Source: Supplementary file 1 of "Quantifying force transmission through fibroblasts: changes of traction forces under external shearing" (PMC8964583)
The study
The authors push on single mouse embryonic fibroblasts with a calibrated glass microneedle while measuring the traction forces the cells exert on the soft gel beneath them, to study how an external force is passed to the adhesion sites.

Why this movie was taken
It is a phase contrast recording of one shearing experiment, used to monitor the cell and to calculate needle bending, and so the applied force. It is probably the cell of Fig. 2, but the file caption does not say which cell. The cell sits on a fibronectin-coated polyacrylamide gel (about 16.5 kPa). The needle is inserted into the cell directly above or below the nucleus, then driven horizontally towards the nucleus at a constant 5 µm/s. The cells express mNeonGreen-zyxin and the gel contains fluorescent beads, but neither is shown here. Single panel, greyscale; printed clock from 0.00 to 25.74 s, frames about 1.2 s apart (0.85 fps). Scale bar 40 µm.

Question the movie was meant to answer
How do the cell, its attachments and the needle behave as the needle is driven sideways?

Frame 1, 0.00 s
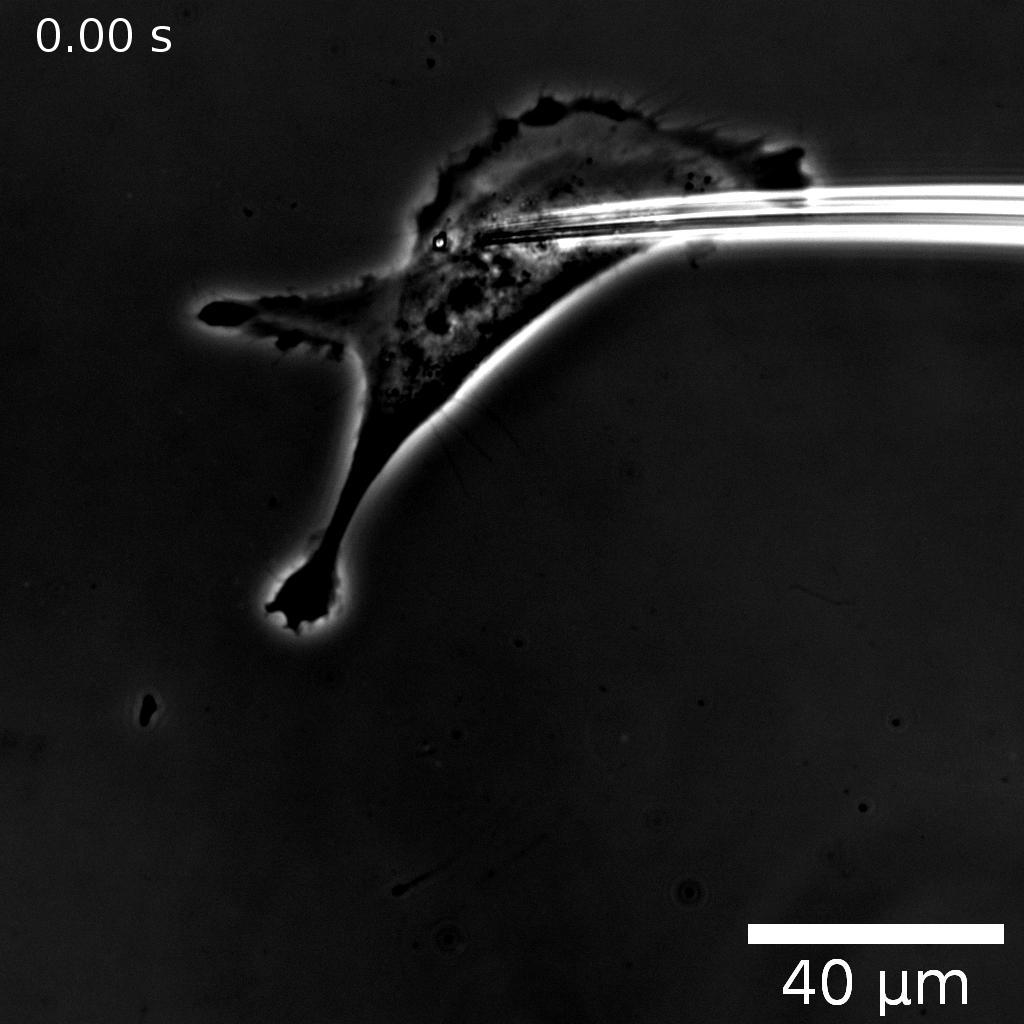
This fibroblast is held in shape by a balance of forces: actomyosin bundles pull inward, and integrin-based adhesions, where zyxin gathers, pass that pull to the fibronectin-coated gel. The nucleus is tied into the same network through actin and intermediate filaments. Pushing near it therefore tests which adhesions receive an outside load, and whether the cytoskeleton carries it across the cell or yields locally.

At the start the cell is well spread and polarized, about 100 µm across. It has a broad, thin lamella with a dark, ruffled rim and fine spikes, a short forked protrusion, and a long, narrow tail ending in a splayed foot. The tips of these extensions are probably its main anchors, although phase contrast cannot show adhesions directly. Between lamella and tail, the smooth, inward-curving free edge is what contractile tension produces between distant anchors, and its strong halo suggests a thick, steep margin there.

The needle crosses one end of the lamella and its tip lies in the granule-rich cell body, beside what is probably the nucleus, with dark nucleolus-like spots on its tail side. The slight curve near the tip could be its resting shape or preload. Nothing appears torn or detached, so this is the reference state for the push.

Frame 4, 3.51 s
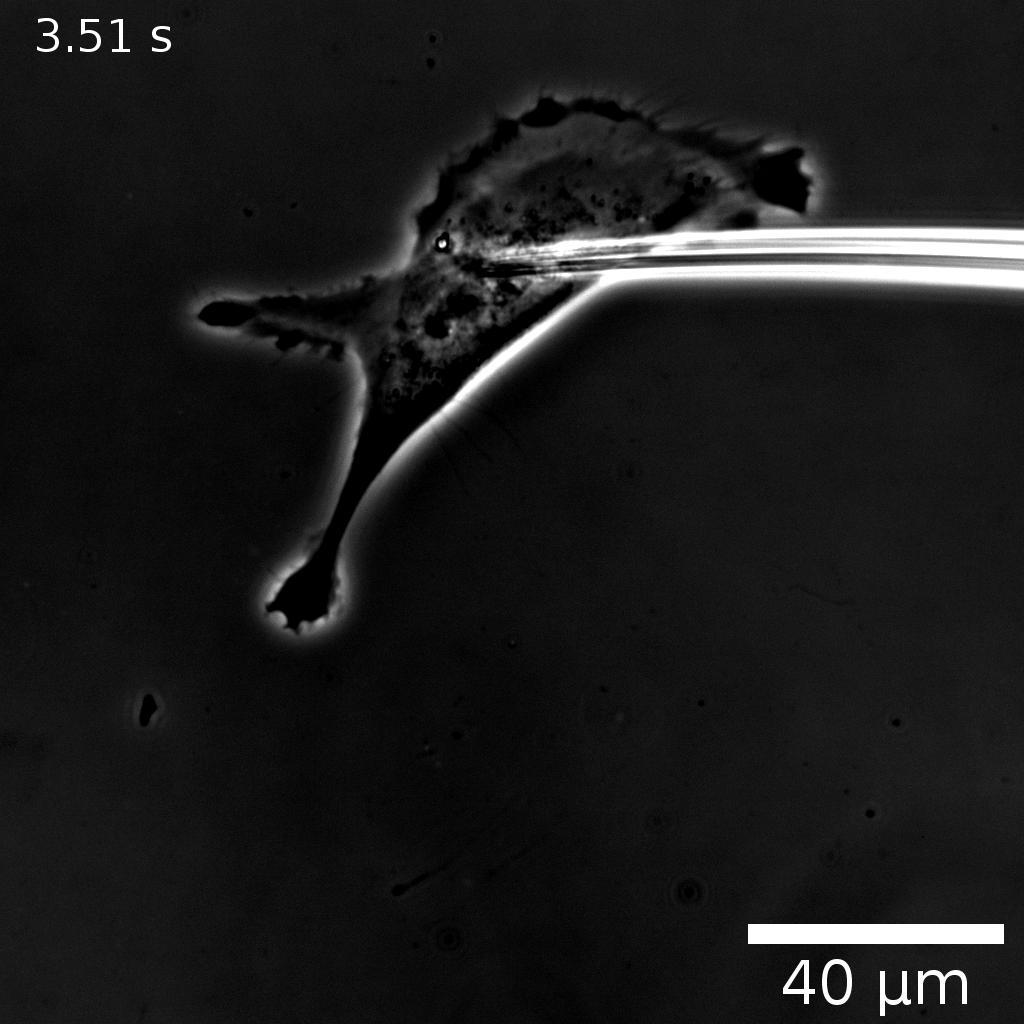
The fibroblast is now taking up load, but it yields mainly around the needle. The needle sweeps toward the probable nucleus and tail; its visible shaft advances about 7 µm while the tip advances only 4-5 µm. This lag bends the needle, so the cell body is pushing back. The granular cytoplasm between tip and nucleus narrows, and the nucleolus-like spots already drift slightly the same way, the one nearer the needle by about 1.4 µm and the farther one by about 0.6 µm. The cytoplasm is probably being compressed and displaced in a gradient, as expected of a viscoelastic actin and intermediate-filament network. The free margin on the tail side also begins to bow outward, by up to about 1 µm near the needle.

The tail foot, forked protrusion and outer lamella hold their positions, so no anchor has visibly failed. That does not mean they carry no force: on this gel, extra traction could move adhesions too little to see here. The dark patches at the lamella's end were uncovered by the passing shaft rather than newly extended. Within 3.5 s this looks like passive mechanics, with no visible contraction or retraction.

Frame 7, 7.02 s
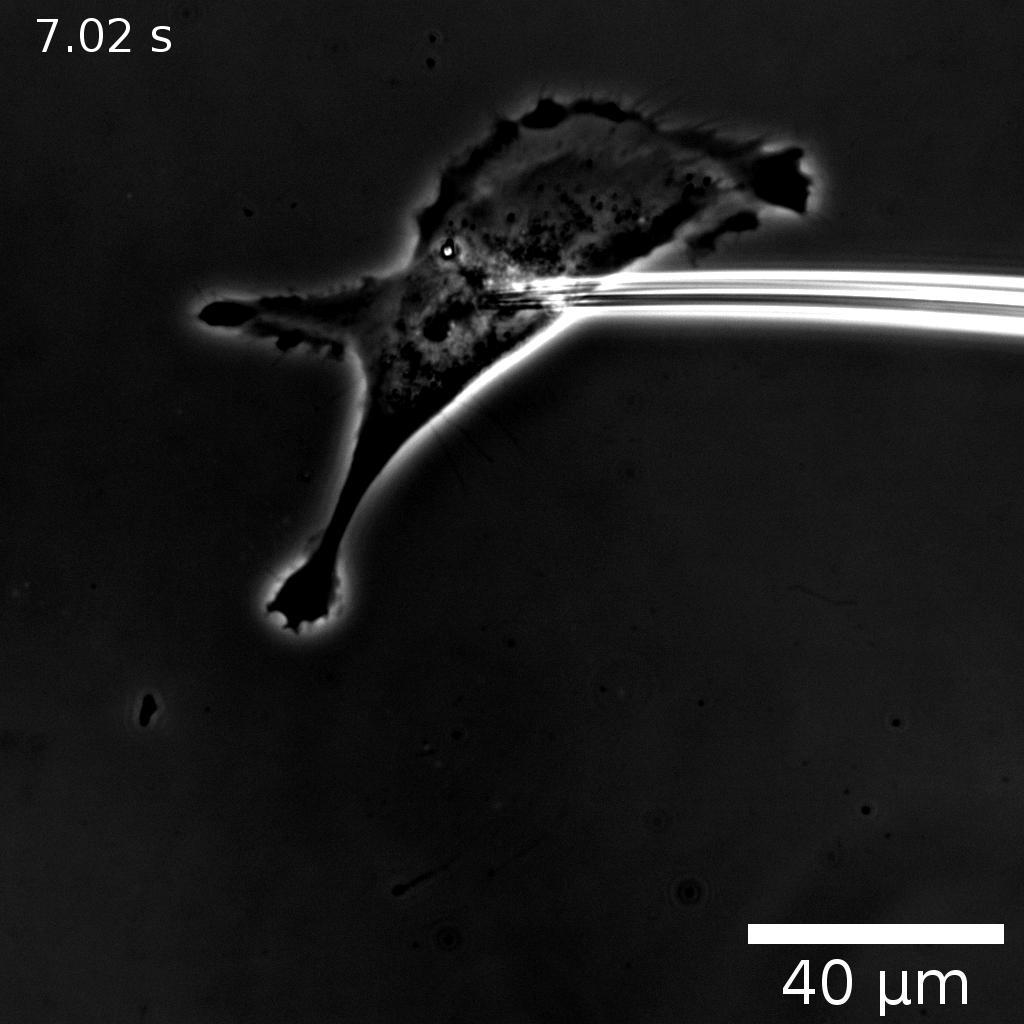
The fibroblast keeps resisting the needle, with the load still absorbed mainly near it. The visible shaft advances about another 7 µm while the tip, now level with the probable nucleus, advances roughly 5 µm, so needle bending and therefore force are probably still rising. A refractile granule left behind the tip drifts about 1.3 µm the same way, steadily through the interval. It is probably towed through a connected actin and intermediate-filament network, so displacement is not confined to material ahead of the tip. The nucleolus-like spots move less than 1 µm, suggesting that the nucleus is only loosely coupled to the needle or well tethered.

The lamella margin emerging behind the shaft is continuous and uncut. Ahead of the needle, the free margin on the tail side bows outward by another 1.3-1.7 µm near the shaft, while farther toward the tail it hardly moves. The needle therefore loads the edge as well as the interior, probably by pressing on the cortex or through the cytoplasm in front of it. The tail foot, forked protrusion and lamella corner hold, with no visible detachment or retraction.

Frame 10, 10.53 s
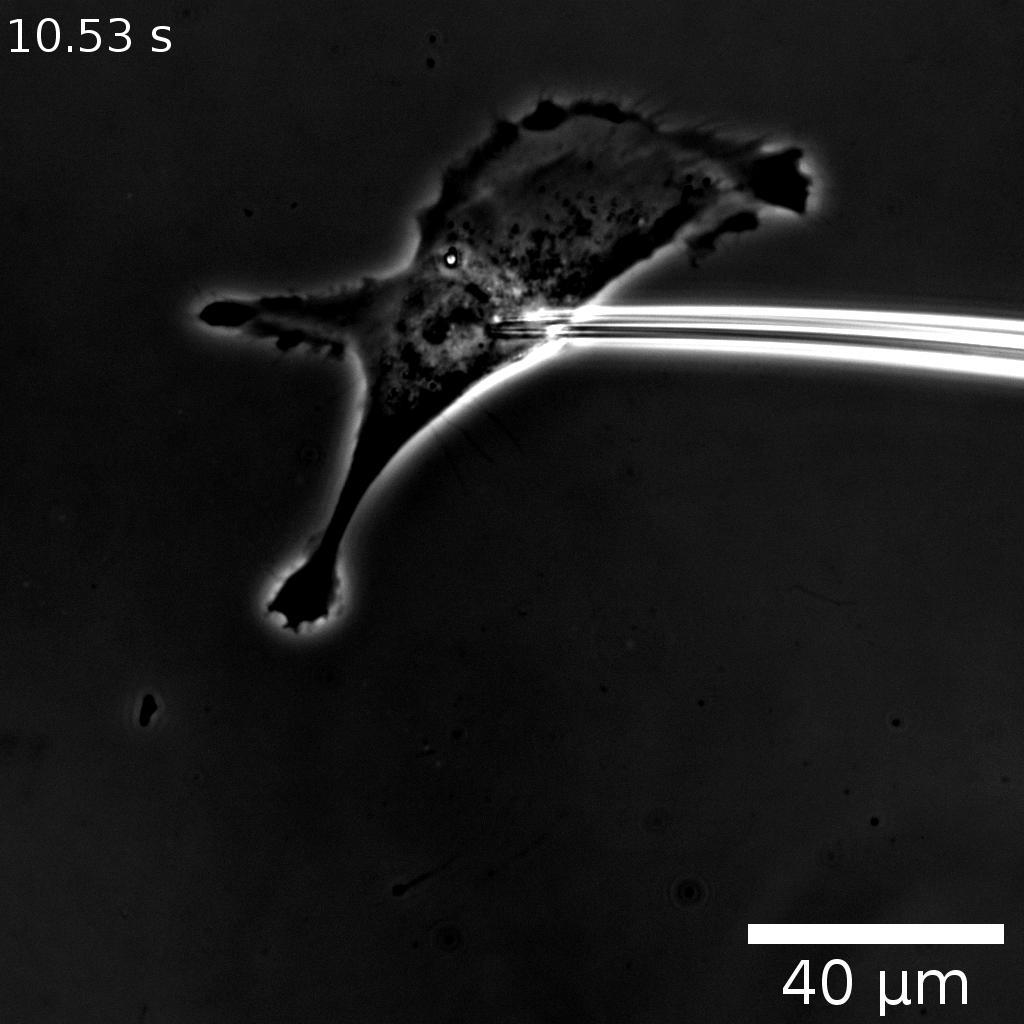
The fibroblast still resists the needle and goes on deforming around it, inside and at its edge. The visible shaft advances about 7 µm but the tip only 4 to 5 µm, so bending, and with it the applied force, is probably still rising without an abrupt yield. The refractile granule behind the tip drifts steadily by another 1 to 1.4 µm. This fits a connected cytoskeletal network being stretched and dragged, though the granule's lag means the cytoplasm is also shearing or the needle is partly slipping through it.

The tip has drawn alongside the nucleolus-like spots, which drift only about 0.3 to 0.8 µm. The probable nucleus is therefore carried along only weakly; either its tethers hold it or the needle is passing beside or over it.

The free margin on the tail side, concave at the start, now bulges outward beside the needle, about 2 µm more than before, so the contractile edge is being pushed along. No open track or cut remains behind the needle. The tail foot, forked protrusion and lamella corner hold, so local deformation accommodates the push without visible detachment.

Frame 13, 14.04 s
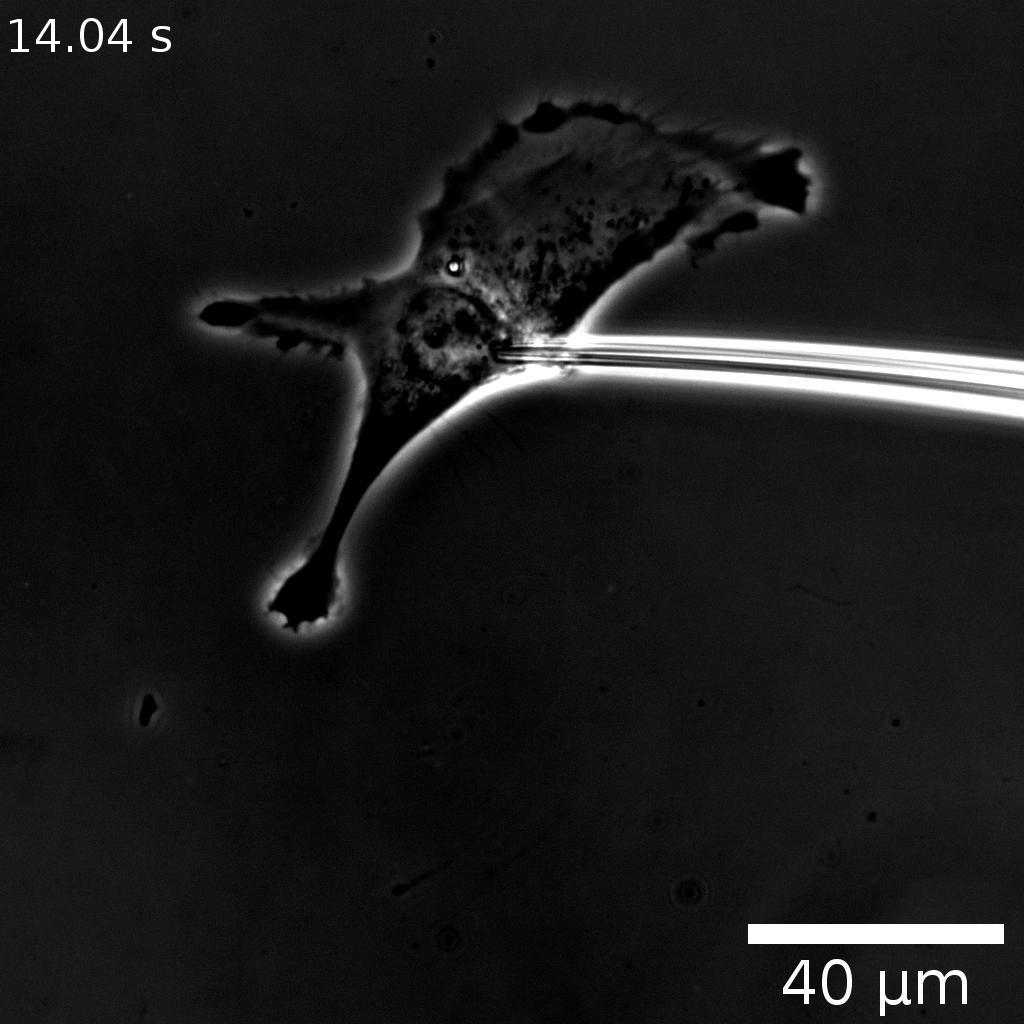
The fibroblast is still resisting, and its free margin is now strongly loaded on both sides of the needle. The shaft advances about 6 µm while the tip advances only about 3.5-4 µm, so needle bending, and probably force, keeps rising without a sudden yield. The lamella-side edge is drawn into a corner where the needle crosses it, and the tail-side bulge grows by up to about 3 µm. The contractile cortex is therefore probably being dragged with the needle.

A dark, curved outline now appears between the refractile granule and the tip, probably the nuclear border, uncovered or deformed as the needle moves along its flank. The nucleolus-like spot nearer the needle drifts about 1.1 µm and the farther one about 0.6 µm. Since the start they have moved about 4 and 2 µm, while the tip has moved about 18 µm. The nucleus is thus being drawn along slowly, and the unequal movement of its spots suggests that it is also turning or shearing. The granule is towed another 1.2 µm or so, showing that strain persists behind the tip.

The tail foot, forked protrusion and lamella corner hold. Nothing visibly tears or detaches, although the traction beneath them may be changing unseen.

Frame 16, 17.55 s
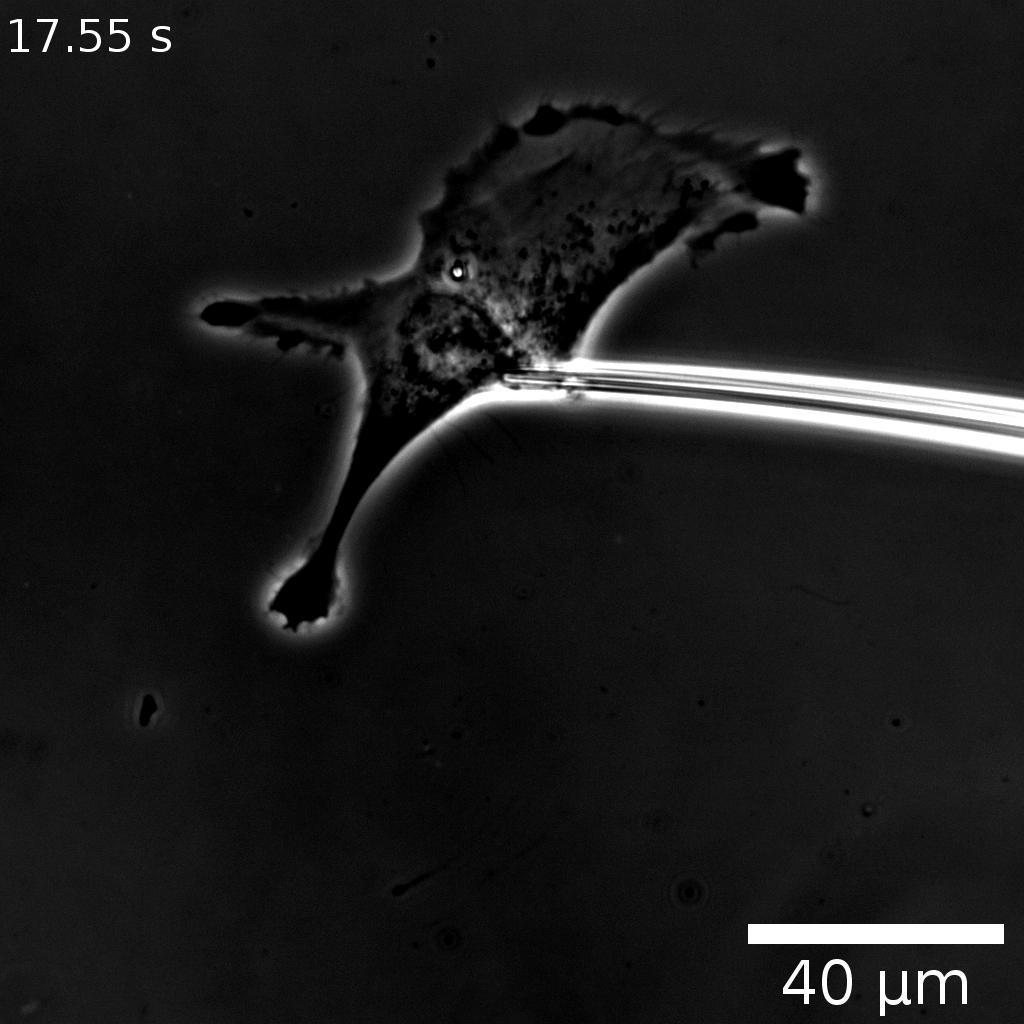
The fibroblast is still holding against the needle, and the deformation now reaches its far side. The shaft advances about 6 µm and the tip about 3.5 µm, steadily, so needle bending, and probably force, is still growing without a sudden yield. The free margin follows the needle by about 3 µm where they cross: the lamella-side edge is pulled into a steeper curve and the tail-side edge bulges outward. That matching movement supports the idea that the contractile cortex is being dragged with the needle rather than slipping beneath it.

Inside, the refractile granule is towed only about 1 µm, and the nucleolus-like spots shift by about 0.7 to 1.2 µm. The ruffled rim opposite the needle creeps inward another 0.4 µm, about 1 µm since the start. Strain therefore falls off steeply away from the needle but crosses the whole cell. In the companion recording of beads in the gel, the gel under lamella and cell body has been drawn about 0.1 µm the same way by now, so extra force is reaching adhesions there.

The tail foot, forked protrusion and lamella corner stay put, and no tear is visible. The stretch remains consistent with passive viscoelastic deformation; nothing yet requires active contraction.

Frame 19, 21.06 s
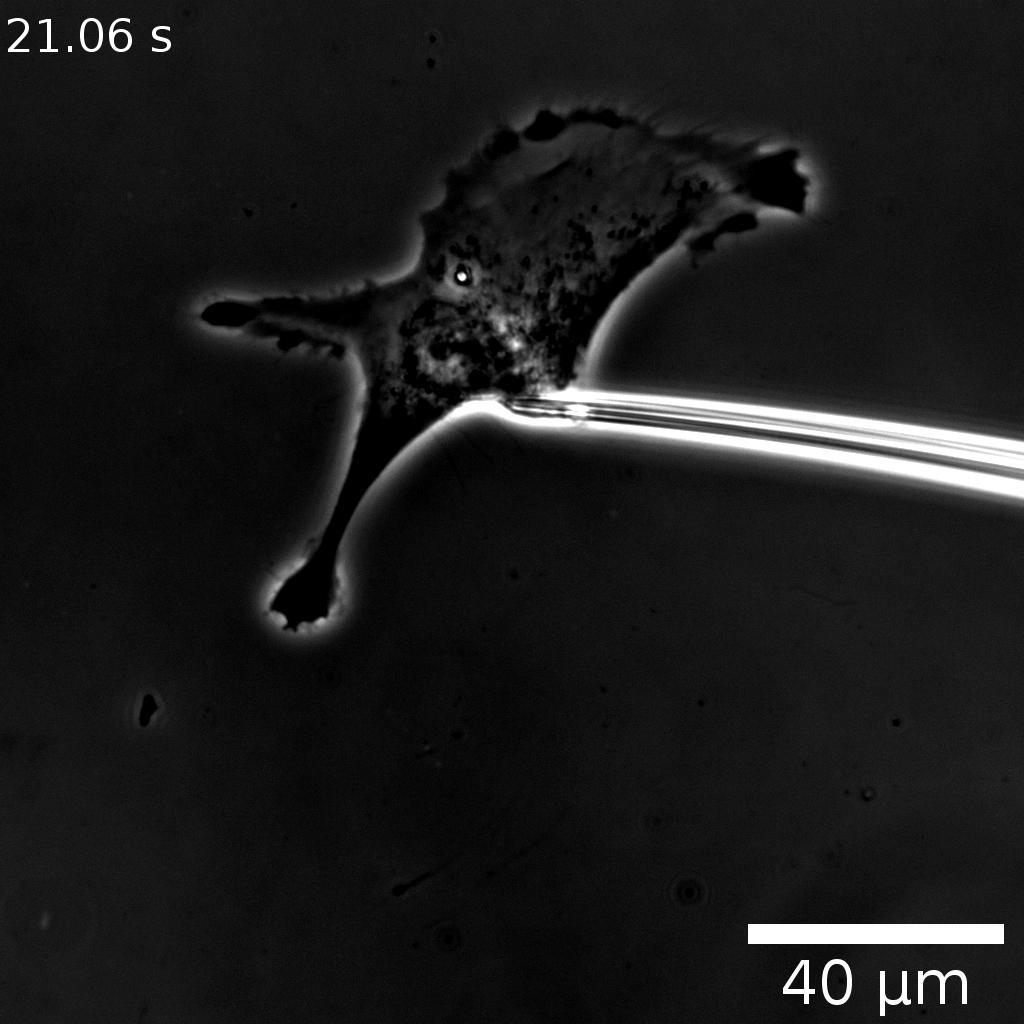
The fibroblast is still holding the needle back, but the deformation is now concentrating into a thin pocket of cell edge around the tip. The shaft advances about 6-7 µm and the tip only about 4-5 µm, so bending, and probably force, is still rising. A slip or rupture should let the needle spring straight, and it does not.

The tip has reached the tail-side margin, which now kinks there: the edge along the needle is pushed outward while the edge just toward the tail moves little. Probably the membrane and cortex are stretched over the needle, although halo glare hides whether they still cover it. The lamella-side margin is drawn along with the needle, its curve steepening.

The refractile granule is towed roughly 1 µm, and the granular cytoplasm beside the nucleus also shifts toward the needle, so the interior remains mechanically coupled to it. The ruffled rim opposite the needle creeps inward faster than before, by about 0.7 µm. The lamella there is probably sliding or retracting over its adhesions, because the gel beneath moves far too little to account for it. The tail foot, forked protrusion and lamella corner hold.

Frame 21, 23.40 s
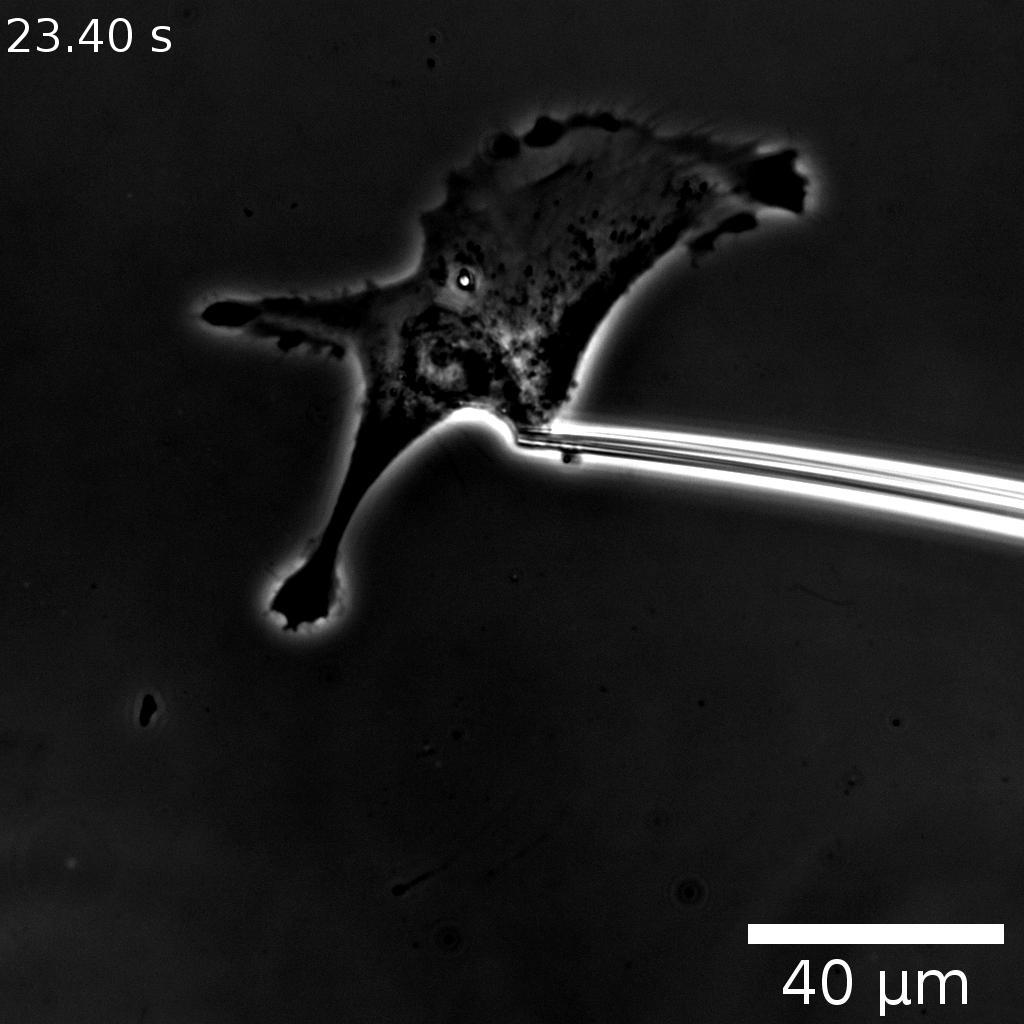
The fibroblast partly yields at the needle, then resumes slower yielding under rising load. In the first half of this interval the tip jumps about 3 to 3.5 µm in 1.2 s, roughly twice its previous pace, and the shaft jumps with it. In the second half both slow again. Even the jump is less than the roughly 6 µm the drive should supply in that time, and the needle's curve keeps increasing. Force therefore probably climbs more slowly for a moment rather than falling.

The pocket of edge ahead of the tip gives way to a sharper step against the tail-side margin. Probably the thin cortex there slipped or tore, which phase contrast cannot decide. A small dark body on the needle's leading side becomes distinct as the shaft leaves the margin; it had ridden there as a faint patch in earlier frames, so it is not new evidence of tearing.

The cell still drags a narrowing tongue of granular cytoplasm, the refractile granule follows about 1 µm, and the probable nucleus shifts by about 1 µm or slightly more. The rim opposite the needle creeps inward another 0.8 µm or so, so tension continues to cross the cell. The tail foot, fork and lamella corner hold.

